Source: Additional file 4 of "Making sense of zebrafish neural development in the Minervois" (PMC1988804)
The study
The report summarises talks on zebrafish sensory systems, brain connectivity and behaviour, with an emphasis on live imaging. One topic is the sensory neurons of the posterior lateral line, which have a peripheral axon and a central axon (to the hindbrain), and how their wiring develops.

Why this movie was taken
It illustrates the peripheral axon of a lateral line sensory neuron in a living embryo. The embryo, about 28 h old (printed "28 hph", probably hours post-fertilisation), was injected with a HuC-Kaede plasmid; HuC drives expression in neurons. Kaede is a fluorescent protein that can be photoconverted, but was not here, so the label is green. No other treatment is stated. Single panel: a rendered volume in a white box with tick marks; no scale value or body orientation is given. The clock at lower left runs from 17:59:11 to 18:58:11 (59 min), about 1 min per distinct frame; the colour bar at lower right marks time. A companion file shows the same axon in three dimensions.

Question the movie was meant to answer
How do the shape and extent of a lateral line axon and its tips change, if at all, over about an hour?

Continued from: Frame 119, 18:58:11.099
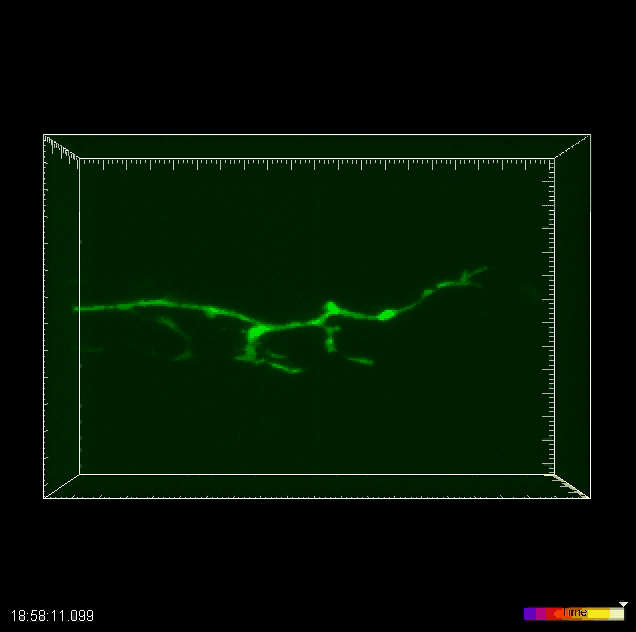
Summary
A posterior lateral line sensory neuron extends its peripheral axon by probing with fine, probably actin-based filopodia and sending cytoplasm into some of them. Kaede shows this filling, not the cytoskeleton beneath. The axon began with a broad growth cone (17:59) that narrowed into a bent shaft. A companion three-dimensional view shows its thick end turning through depth by 18:03. A filopodium from the side of this arm (18:09) filled at 18:15–18:17 and became the leading path, while the older arm curled back (from 18:21) and thinned to a thread (18:33–18:39). A second leading filopodium filled at 18:22–18:24 but drained by 18:27, and the path ahead stayed largely unfilled until 18:49–18:53. Meanwhile the axon built a side branch at its bend, forked by 18:29. The branch's arms spread apart as the segment between them lengthened, clearest by 18:58, when the tip ended in splayed filopodia.

The bend lagged while the distal axon more nearly followed a faint patch ahead, so the axon lengthened between them. In other studies, pioneer axons are guided by the migrating primordium (PMC6718271). Towing, tip growth and tissue movement probably all contribute, but the movie cannot apportion them.

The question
Partly answered. Change in shape is clear: the single broad growth cone (17:59) becomes a thinner, beaded axon with side branches and a small splayed tip (18:58). Tips change within a minute or two, by extension, filling, draining and loss, with both stalls and advances (18:22, 18:29, 18:45), and the leading tip at the end is not the original one.

The visible axon becomes about three and a half times longer in the flat view. Some of this may be shaft carried into view, because its origin lies outside the volume. Lengthening between bend and tip from 18:29 to 18:58 is firmer evidence of real extension, though flattening of the curve in depth could add to it. The rate and cause remain unresolved: there is no scale value, the primordium is unlabelled, and over the hour the tip advances only slightly farther than the faint patch.

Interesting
1. From 18:29 to 18:58 the bend moves about a quarter as far as the faint patch, the distal swelling about three quarters, and the tip nearly as far. The axon may be pulled against an anchored branch. Fairly confident in the unequal motion, less in towing; the patch's identity is unknown. Test: label primordium and somites in another colour, then sever the axon between bend and tip and look for recoil, or stop the primordium.

2. Filling is reversible, even in a main arm: the original thick end emptied to a thread, a filled filopodium drained by 18:27, and the leading path dimmed around 18:55 before refilling. Commitment may need stable microtubules or adhesion. Confident in the reversals; the arm's loss is seen only in the three-dimensional view. Test: image EB3 and an actin reporter with a cytoplasmic marker.

3. Side branches at the bend persist while their ends turn over, and fill alongside the tip by 18:53; a dim collateral also grows nearer the cell body from about 18:40. They could become separate contacts with future neuromast cells, or be temporary anchors. Confident they persist to the end; their fate is a guess. Test: follow them through neuromast deposition, and ablate one branch.

